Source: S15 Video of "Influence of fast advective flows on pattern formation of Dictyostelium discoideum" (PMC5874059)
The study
The authors put starved Dictyostelium discoideum AX2-214 amoebae in a microfluidic channel (2 mm wide, 50 mm long, about 0.1 mm high) and pump buffer through it. The flow carries the secreted signal cAMP downstream, while the cells stay attached to the bottom. Experiments and simulations test how flow affects cAMP signalling and the cells' collective behaviour.

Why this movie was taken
Most recordings in the study are low-magnification dark-field; this one is bright-field at 4X, to look more closely at the cells during a long recording under flow. Flow velocity is 10 mm/min. Single panel, no fluorescent marker, so grey levels show only cells and illumination. Flow direction is not marked in the frames; the paper's channel diagram has flow from left to right, but this is not confirmed for this movie. The printed clock (h:min) runs from 02:00 to 12:31, probably time since the start of starvation; distinct images are about 80 s apart, calculated from the clock. Scale bar 500 µm.

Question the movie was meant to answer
How do the position and arrangement of starved cells change over time under constant flow, if at all?

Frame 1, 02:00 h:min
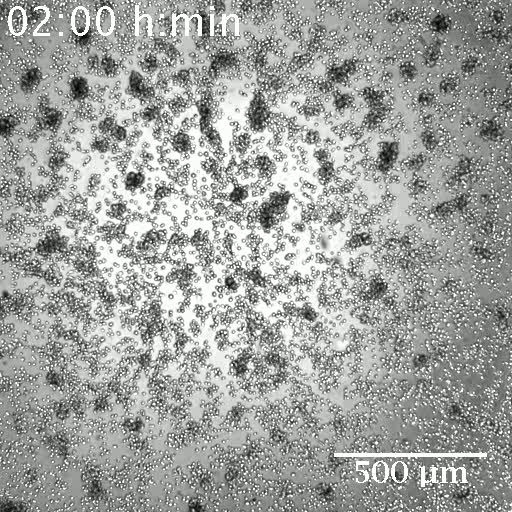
These are starved *Dictyostelium* amoebae, single cells that survive famine by gathering into a multicellular body. In other work, starvation switches on the genes for cAMP signalling over several hours: a cell that senses cAMP through its receptor cAR1 makes and secretes more, phosphodiesterase degrades it, and the relay travels as waves every several minutes. Cells crawl up each wave toward its source, later joining head to tail into streams and mounds. Here buffer flowing at 10 mm/min sweeps the secreted cAMP downstream, while cells hold on to the floor by adhesion. The experiment asks whether such cells can still rearrange, and where they go.

At 02:00 the population looks largely undeveloped. Most amoebae are small, roundish and separate, scattered densely over the floor, with no shared orientation and no head-to-tail streams. Many others already sit in compact clumps, mostly some 50–100 µm across, a few elongated, where piled-up cells block more light. If the clock counts from starvation, this is early for cAMP-guided aggregation, so the clumps probably formed by cell–cell stickiness, perhaps in suspension before loading or soon after settling; early adhesion proteins such as DdCAD-1 could contribute. One frame cannot show whether the cells are signalling or moving.

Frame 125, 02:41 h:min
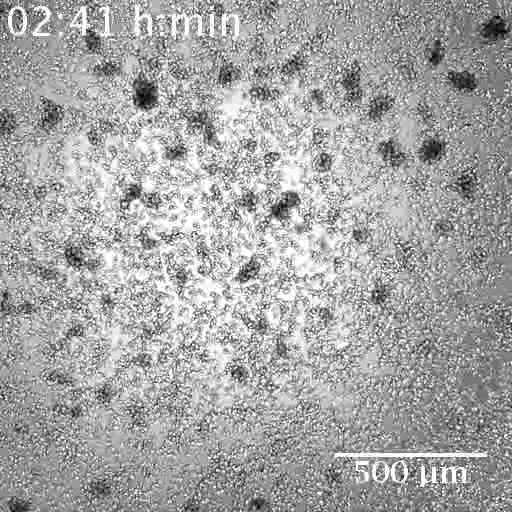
The amoebae are spreading out rather than gathering. Over these 41 minutes most loose clumps thin and vanish, and single cells carpet the floor more evenly: in the well-lit centre, clear floor falls from about a fifth of the area to a tenth by 02:23. The likely process is random, pseudopod-driven crawling by cells gaining a hold on the substrate; starved cells in other work cover several µm a minute, enough to leave a clump in this time. Some late-settling cells could also help to fill the gaps.

This supports the earlier view that the clumps were not cAMP aggregation centres, which should draw cells in. A few stay dense and compact, probably because cell–cell adhesion there outweighs the pull to spread.

A few dense clumps are moved by the flow, it seems. Between 02:03 and 02:05 several vanish, two of them on the presumed upstream side, and similar dense ones appear farther along the presumed downstream direction, the nearest match about 200 µm away. That is far too fast for crawling, so flow probably rolled weakly anchored clumps, in the direction the channel diagram predicts, although single clumps cannot be matched with certainty. Later the survivors stay nearly put, and the carpet is not swept away, which fits firm adhesion. No streams or shared orientation appear, though compression blurs cell outlines.

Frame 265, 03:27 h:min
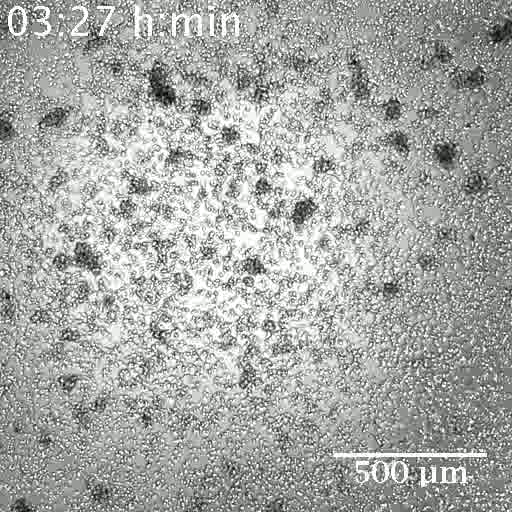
The surviving clumps are now creeping together in one direction while the single-cell carpet stays in place, still without streams or shared orientation. From 02:41 to about 03:03 they barely move. By 03:27 many lie roughly 20–60 µm to one side, about 1–2 µm/min, while those along the lower edge hardly shift, so stage drift alone cannot explain it. A taller clump reaches into faster fluid and feels more drag, so flow probably biases how its basal cells make and release attachments. The cells' own crawling could also carry the clumps at this speed, and if flow runs as in the paper's diagram, the drift is downstream.

Adhesion within clumps is still being remodelled: one loose, elongated cluster separates into two compact ones, and several others thin further. Dispersal has slowed, leaving a core of well-stuck clumps. None visibly recruits the surrounding cells, so cAMP-guided aggregation is not yet evident, as expected this early if the clock counts from starvation.

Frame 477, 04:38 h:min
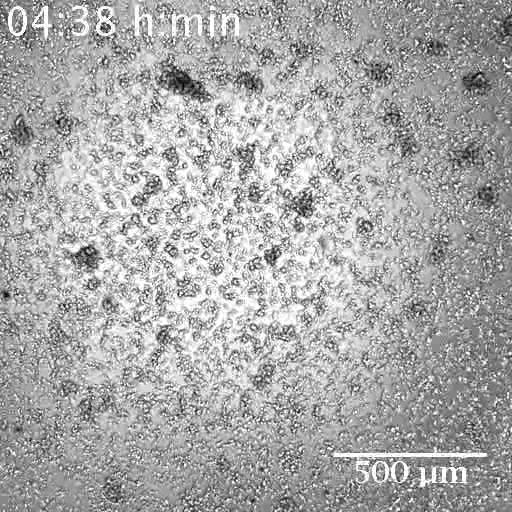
The amoebae are only beginning to regroup locally, as the earlier spreading phase ends. The even carpet turns coarser, most clearly after about 04:20, as some neighbouring cells draw into small knots, roughly 20–40 µm across. The share of bare floor has hardly changed since 03:27, so most cells are still loose, and focus changes may exaggerate the knots' outlines. In other work, starved cells at this age gain cAMP receptors and adhesion proteins such as DdCAD-1, then csA. Probably cells that meet while crawling now stick together, perhaps helped by short-range cAMP attraction. The knots are scattered, without streams, shared orientation or a dominant centre, so long-range recruitment is not evident.

The large clumps are also rearranging. One extends toward a smaller neighbour by 03:39 and appears to absorb it, then swings round and stays elongated. Several others creep on in the earlier direction, about 0.5–1 µm/min, but two dense ones barely move. Uneven anchorage could explain this: drag and crawling shift a clump only where its basal cells release their grip.

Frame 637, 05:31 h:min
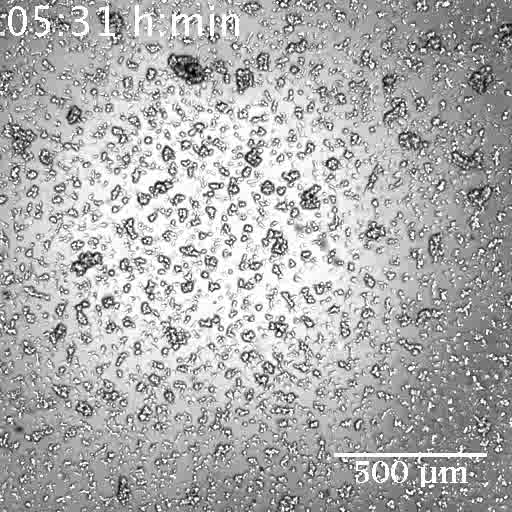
The amoebae are completing the local regrouping that began earlier, and the carpet has become an array of small separate clusters. Knots sharpen gradually and are clearest after about 05:14. By 05:31 most near the centre are 20–50 µm across, probably several cells each, with bare floor between them. Sharper focus helps, but the widening gaps support real gathering.

Cells that meet by crawling are probably held by strengthening cell–cell adhesion, with csA rising at this age in other work. Flow at this mean speed should carry cAMP away faster than it diffuses upstream, except in slower fluid near the floor, so any attraction is likely short-range. The many similar clusters fit this, and no stream or dominant centre appears.

Large clumps are remodelling too: the longest shortens from roughly 170 to 120 µm as it rounds up, while another becomes larger and lumpier, probably by joining neighbours. Several creep on in the earlier direction at about 0.3–0.7 µm/min, and others hardly move.

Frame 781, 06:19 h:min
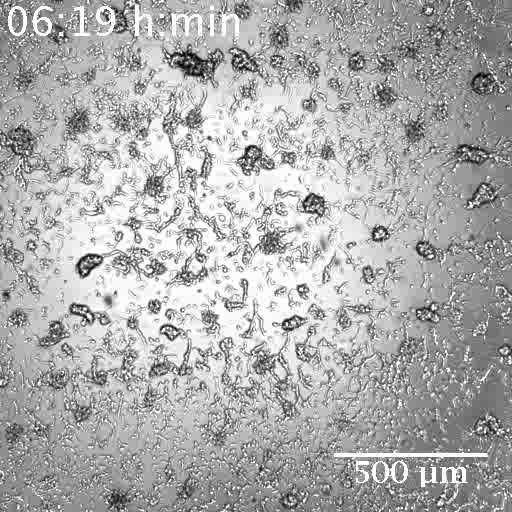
The amoebae are switching from sticking in small clusters to streaming, the first strong sign here of cAMP-guided aggregation. Until about 05:55 the clusters persist, some enlarging. Then they open into elongated cells, but not all at once: the lowest strip opens at about 06:02–06:09, the upper and central areas at about 06:06–06:19, while a strip between them keeps compact clusters. Many of the freed cells line up in short chains and branching streams, the longest nearly 300 µm. The knots were therefore a temporary stage, not finished aggregates as I implied.

In other work, cells at this age have enough cAR1 and adenylyl cyclase ACA to polarise and relay cAMP; ACA at the rear helps followers line up (PMC5445419), while csA strengthens contacts. The opening zones lie along the presumed flow axis, and in another recording of this study at the same flow speed the signalling waves are drawn out along the channel, so timing differs mainly across it. A passing cAMP signal is therefore a likely trigger, though none is imaged and local differences in maturation are possible.

Several aggregates, roughly 80 µm across, now have fringes of radially arranged cells, suggesting local recruitment or loosening, while other clumps tighten into smooth-edged masses. Streams point various ways, several across the presumed flow axis, so drag alone does not explain them. No single centre dominates.

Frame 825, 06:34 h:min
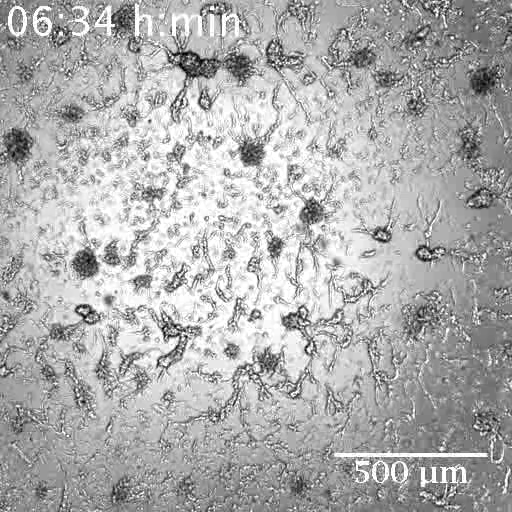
The aggregation is consolidating unevenly: some streams feed growing branches while others come apart. In the central area, chains link and stretch until about 06:25, then by 06:31 most break into small groups and single cells. Streaming is thus still reversible, not the settled switch my last note suggested. These cells probably lose a shared cAMP gradient, through washout, changing signal timing or competition between centres, before adhesion locks the chains; strong illumination there is another possibility.

Below this area, streams thicken and join into branched networks over 300 µm long, and two compact clumps gain forked arms of elongated cells, which suggests recruitment. Those arms lie mostly across the presumed flow axis.

Large smooth clumps become round, grainy mounds about 80–90 µm wide, several fringed with radial cells. One lobed clump fuses around 06:26, then gains its fringe. Nearby clumps change minutes apart, at about 06:22, 06:26 and 06:29, so a focus shift is unlikely; renewed cell polarisation by cAMP could loosen their edges.

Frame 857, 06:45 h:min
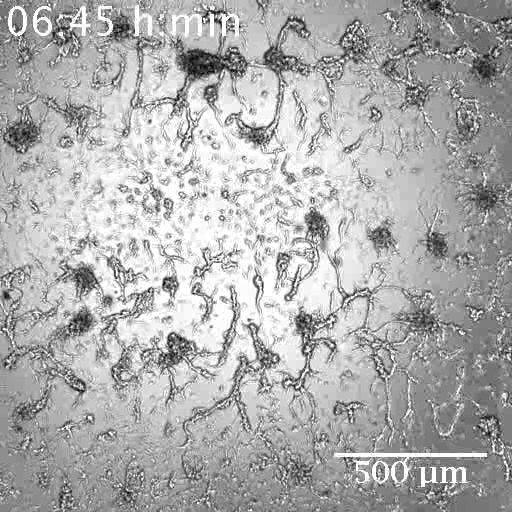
The amoebae are building longer-range connections, and even existing mounds are being drawn into them. Streams link a row of aggregates for over 500 µm along the presumed flow axis, while others run across it. One round mound opens into a crescent at the base of a stream nearly 300 µm long, shifting about 60 µm toward a neighbouring aggregate, roughly 5–6 µm/min and compatible with crawling. Its cells are probably following a stronger cAMP source, with csA and tail-to-head relay keeping them in line.

In the lower central area, broken chains rejoin from about 06:38, leaving bare floor between them; above it most cells stay single. Regrouping within about ten minutes supports reversible streaming and could reflect successive cAMP waves, though none is visible.

More smooth clumps become fuzzy mounds at different times, one by 06:39 and two between about 06:41 and 06:43. One of these loses its forked arms, so arms alone do not prove lasting recruitment, as I suggested.

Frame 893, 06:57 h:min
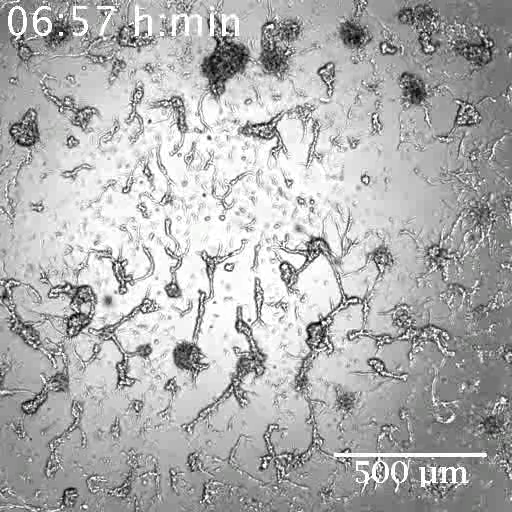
The amoebae keep recruiting cells, but which aggregates are connected is being renegotiated. Along the upper row, the largest mass fuses with its neighbour by about 06:53 into a mound some 150 µm across, while links to the others disappear. The next aggregate in the row loosens into a dark mass fringed with radial cells, and a farther one is compact at 06:50 but frayed by 06:57. The crescent also loses its stream and stays put as a branching node, so my idea that it was being drawn to a stronger neighbour looks wrong.

Lower down, mounds also open, but there they feed into streams. Two adjacent mounds loosen and join as a ring by about 06:53, and another becomes a branched junction. A third shifts about 60 µm, roughly 5 µm/min, as streams link it to a nearby network. Such mixed changes suggest cAMP centres gaining and losing influence, with csA adhesion probably not yet locking cells in place.

Many single central cells form chains after about 06:50, possibly as they become more responsive to cAMP. Several chains run across the presumed flow axis, so drag alone does not align them.

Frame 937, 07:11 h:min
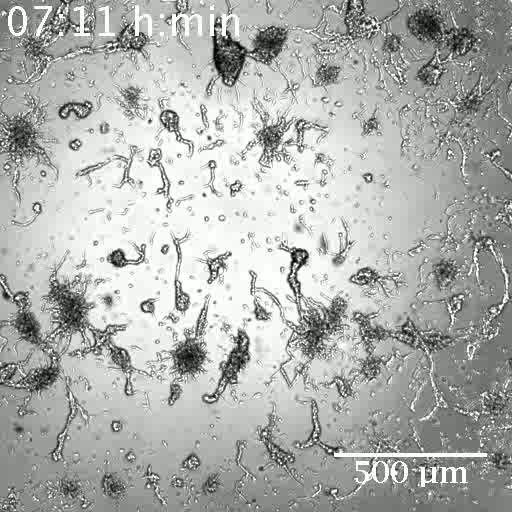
Several aggregates contract and then open outward, so gathering is still reversible. The branched node below the upper row and the left-hand ring each draw in to a dense mass by about 07:02–07:03, then sprout radial cells by 07:06. The right-central node does the same and loosens into a broad patch by 07:11. The lower central mound stays smooth until 07:06 and bursts by 07:11, as its long stream breaks.

The fringes lengthen outward over fairly bare floor, roughly 10 µm/min and within crawling speed, so many of their cells are probably leaving. I was therefore too quick to read fringes as recruitment. Their spread in all directions argues against drag. More likely the centre's cAMP signal weakens or cells desensitise, and csA contacts then fail to hold them, though incoming cells could contribute.

The largest upper mound still stays dense and smooth-edged. Its bridged neighbour tightens by 07:06–07:09 but turns grainy and fringed by 07:11, while new streams form along the right edge. Many aggregates far apart thus open within about ten minutes of one another, so a shared or travelling signal may set the timing, although each responds with its own delay.

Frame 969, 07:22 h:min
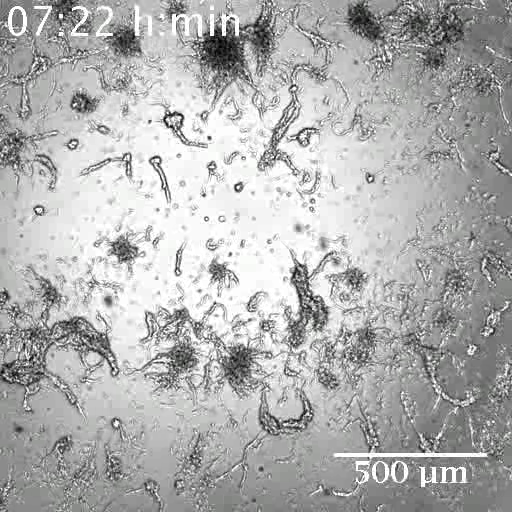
The aggregates are cycling between open and compact states, and cells released from one soon line up again. The radial aggregate below the upper row collapses into a roughly 280 µm stream, largely formed by 07:18. The left-hand burst aggregate becomes a thick arched stream, and the right-central patch tightens into a dense column by 07:21–07:22. So my idea that fringe cells were leaving was incomplete: many probably regroup nearby, perhaps as receptors recover and a cAMP signal returns. csA can then rejoin cells in line.

Other aggregates open as these close. The largest upper mound, dense and smooth until now, becomes fuzzy by 07:15 and then extends long strands. The smooth lower central mound next to the burst one follows by 07:15–07:17. These openings come about ten minutes after the first ones, so they could be late members of the same round, reached by a travelling signal or slower to respond, rather than wholly independent cycles. A single field-wide jolt, such as a change in flow, should have hit all at once and fits less well.

Below them, two streams bend together and join as a U by 07:21, probably through end-to-end adhesion. Several short upper chains barely change, so contacts are not equally labile everywhere.

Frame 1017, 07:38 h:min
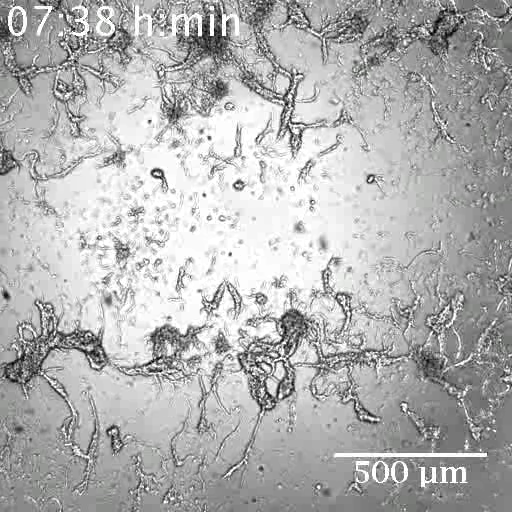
The amoebae are now joining neighbouring aggregates into a network along the lower row, while an aggregate just above disperses. The U-shaped stream meets the adjacent radial mound by about 07:25–07:27, and that mound stretches into the U's arm. The dense right-central column rounds up, becomes fuzzy, then feeds down into the same structure, making a looped mass by 07:38. Streams reach toward it from both sides, and the thick arch on the left persists, so contacts there hold longer than before. Probably nearby centres now share cAMP relay while csA keeps meeting streams joined.

The small central-left aggregate extends arms by 07:30 and scatters into single cells by 07:38, perhaps because its signal is too weak; strong light remains an alternative.

The largest upper mound thins as its strands become branched streams. Several upper chains I called stable shorten, round up or break apart, so their contacts were labile too, just changing later.

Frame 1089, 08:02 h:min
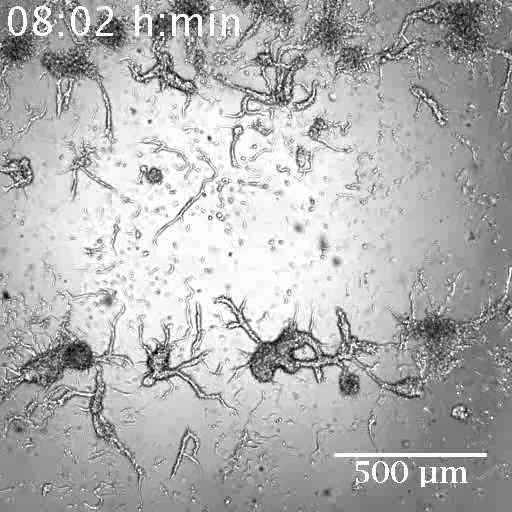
The amoebae are gathering more tightly along the lower row, though the network I described partly comes apart, and loosening still interrupts it. The left-hand mass and one near the upper right turn dark and grainy at about 07:40–07:44. The thick left-hand arch loses its link to its neighbour by 07:42, and its free end rounds into a smooth head by 07:46–07:50, some 80 µm across, with a looser, grainy body behind. By 08:02 the two have swapped: the head is dark and grainy, and the body has tightened to a smooth outline. So the smooth head is a passing state, not a developmental tip. The looped mass also fills in, leaving one main opening. Cell–cell adhesion and cortical tension probably pull these cells together.

The dispersed central cells are still responsive: a chain begins by 07:42 and reaches about 300 µm by 08:02, while scattered cells become fewer. From about 07:50 the middle lower aggregate becomes a star with branching streams, possibly recruiting them.

Elsewhere the cycling continues. The upper branched stream contracts into a mound by 07:50, then extends arms by 07:58–08:02; a small smooth clump loosens at 08:00–08:02. The changes are staggered by minutes and some are opposite in sense, so neighbours respond differently even if a signal reaches them all.

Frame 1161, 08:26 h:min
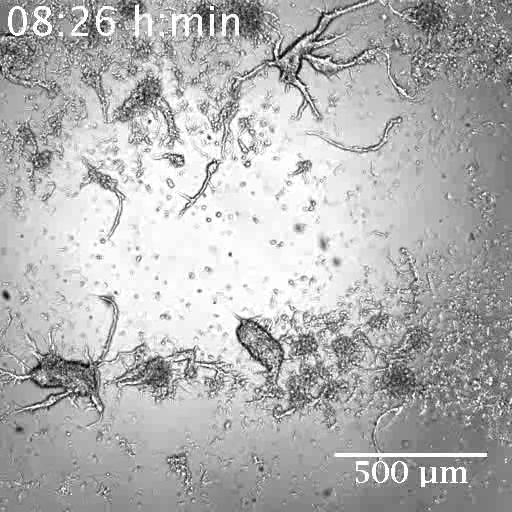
Aggregation remains reversible even in the largest masses, but now part of one survives while the rest comes apart. The looped mass fills in and begins to fray at the same time, by 08:04–08:06, is fringed all round by 08:07–08:10, then sheds cells and small clusters mainly to the presumed downstream side. Its opposite end tightens by 08:22 into a smooth, elongated body roughly 180 by 100 µm. The gathering I described at 08:02 was therefore brief. Cells in this end probably keep stronger csA contacts or a better cAMP signal; advection of cAMP could contribute, but neighbouring mounds also loosen on that side, adding to the scattered cells.

Many other centres loosen in the same ten minutes or so. The left-hand head, already grainy, merges into its body by about 08:08, which then tightens and gains radiating streams. Several upper-left aggregates fray from about 08:07 and scatter into small clusters and single cells by 08:26. The star follows later, contracting by 08:14, then fraying and sending out chains. This partial coordination hints at a shared or travelling signal, but the upper network does the opposite, gathering into a smooth, thick-branched star that lasts from about 08:12. The middle of the field has few free cells left, consistent with earlier recruitment into chains.

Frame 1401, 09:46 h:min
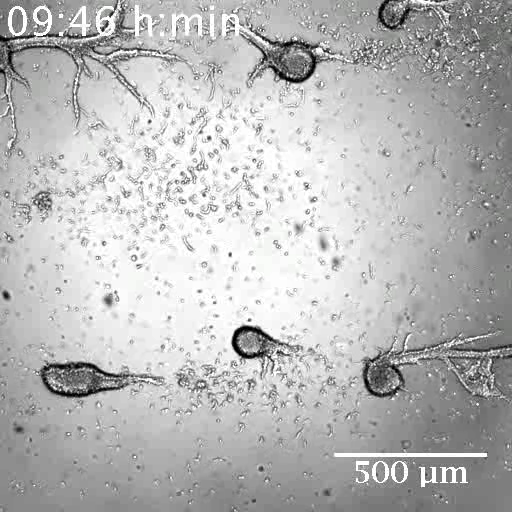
The aggregates go through one more loosening and then consolidate into lasting mounds. From about 08:37 to 08:45 the upper star darkens and frays and its bridging arms fall apart into loose cells, while the lower smooth body roughens and sprouts cells over the same minutes. Both are compact again by about 08:51–08:55, and by 09:46 the star is a round mound some 140 µm across and the lower body one of about 115 µm. The left-hand mass absorbs its neighbour by about 09:19 into a teardrop. Strengthening csA adhesion and steadier cAMP signalling probably now hold them together.

At lower right, scattered cells gather into a column-like mass by 08:43 and organise into branching streams by 09:06. These merge into a thick trunk feeding a compact mound by 09:32, while the carpet there thins, so this is real recruitment. Most main tails or streams lie on the presumed downstream side, as expected if washed-down cAMP guides cells upstream. Drag on loose cells could also shape tails, and the upper mound's thick opposite arms show the pattern is not universal.

The upper central clusters dissolve by about 09:06 and many cells stay single, some elongated, so the recruitment I inferred there did not last. A branched upper-left network reaches toward them but takes in few.

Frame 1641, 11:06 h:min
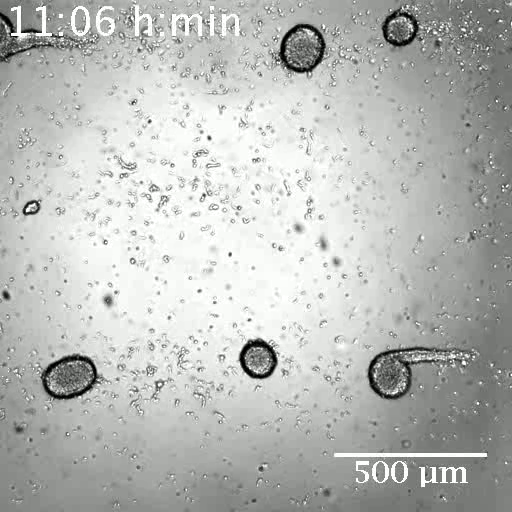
The amoebae are completing the step from streams to tight mounds: the aggregates draw in or shed their arms and none reopens. The upper-left network has visibly shorter branches by 09:59 and is down to one trunk by 11:06. The upper and lower central mounds and the left-hand teardrop become nearly smooth ovals or discs, about 130–170 µm across, by about 10:39. The lower-right mound takes longest: its side branches merge into one tail, whose free end is only some 260 µm away by 11:06. Strong csA contacts, cortical tension and a matrix sheath probably hold these bodies together now, though none is imaged; no developmental tip is visible.

Recruitment is nearly over. Single cells remain in the centre and between the lower mounds, and some lie where arms withdrew, probably left behind. They may respond poorly to cAMP, or the flow may carry it past them.

Mounds shift at most about 70 µm in 80 minutes, in differing directions, so firm anchorage resists drag.

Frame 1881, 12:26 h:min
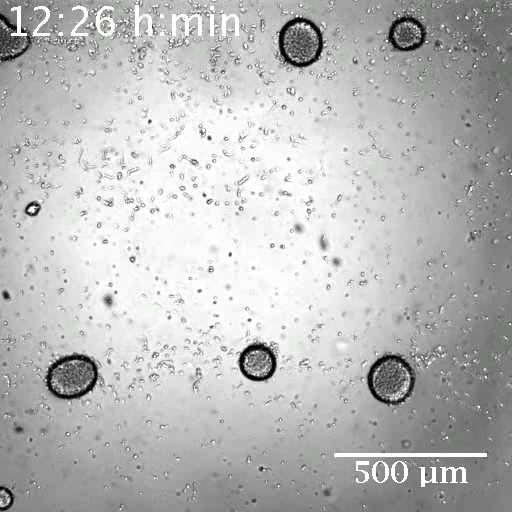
The mounds have reached a near-steady state, and the last streams finish feeding them. The lower-right tail loosens by 11:19 and is mostly gone by 11:32, a pace of roughly 5–10 µm/min that fits crawling. Its mound goes briefly lumpy, then rounds up only about 5% wider, to some 160 µm, so it took in part of the tail, and a trail of singles stays on the floor. The upper-left trunk is likewise drawn in or shed by about 11:32. A small mound also creeps into view at the lower-left corner.

The other mounds keep their size and move under about 30 µm in 80 minutes. Adhesion, cortical tension and a sheath probably hold their shape. No tip shows, though one could point toward the viewer; in other work, aggregates submerged in buffer often stall at this stage.

The central single cells still crawl and briefly pair up but do not gather, which strengthens the view that they lack a usable cAMP gradient or respond poorly to it.

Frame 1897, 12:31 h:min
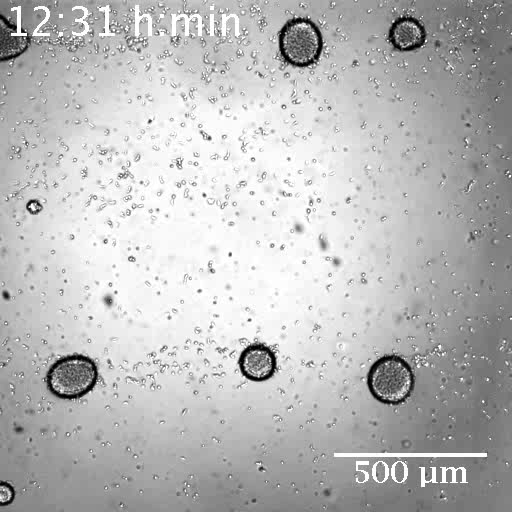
The system has essentially reached its endpoint for this recording: the large mounds keep their size and smooth outline and barely move in these five minutes, so adhesion and tension still hold them together against the flow. The small mound at the lower-left edge is an exception. It creeps some 10–20 µm across the presumed flow axis, which suggests crawling by its own cells rather than drag.

The leftover single cells remain motile. In the centre, some are elongated or paired up to about 12:30, and several of these shapes have shortened or separated by 12:31, while cells between the two left-hand lower mounds reshuffle without joining either. Contacts are therefore still brief, and no stream forms. Fluctuating cAMP could cause the shape changes, but ordinary pseudopod cycling is enough.

Over the whole movie, starved cells under steady flow went from a carpet, through repeated local gathering and dispersal, to a few anchored mounds. Without a no-flow control, this movie cannot show how much the flow shaped that pattern.

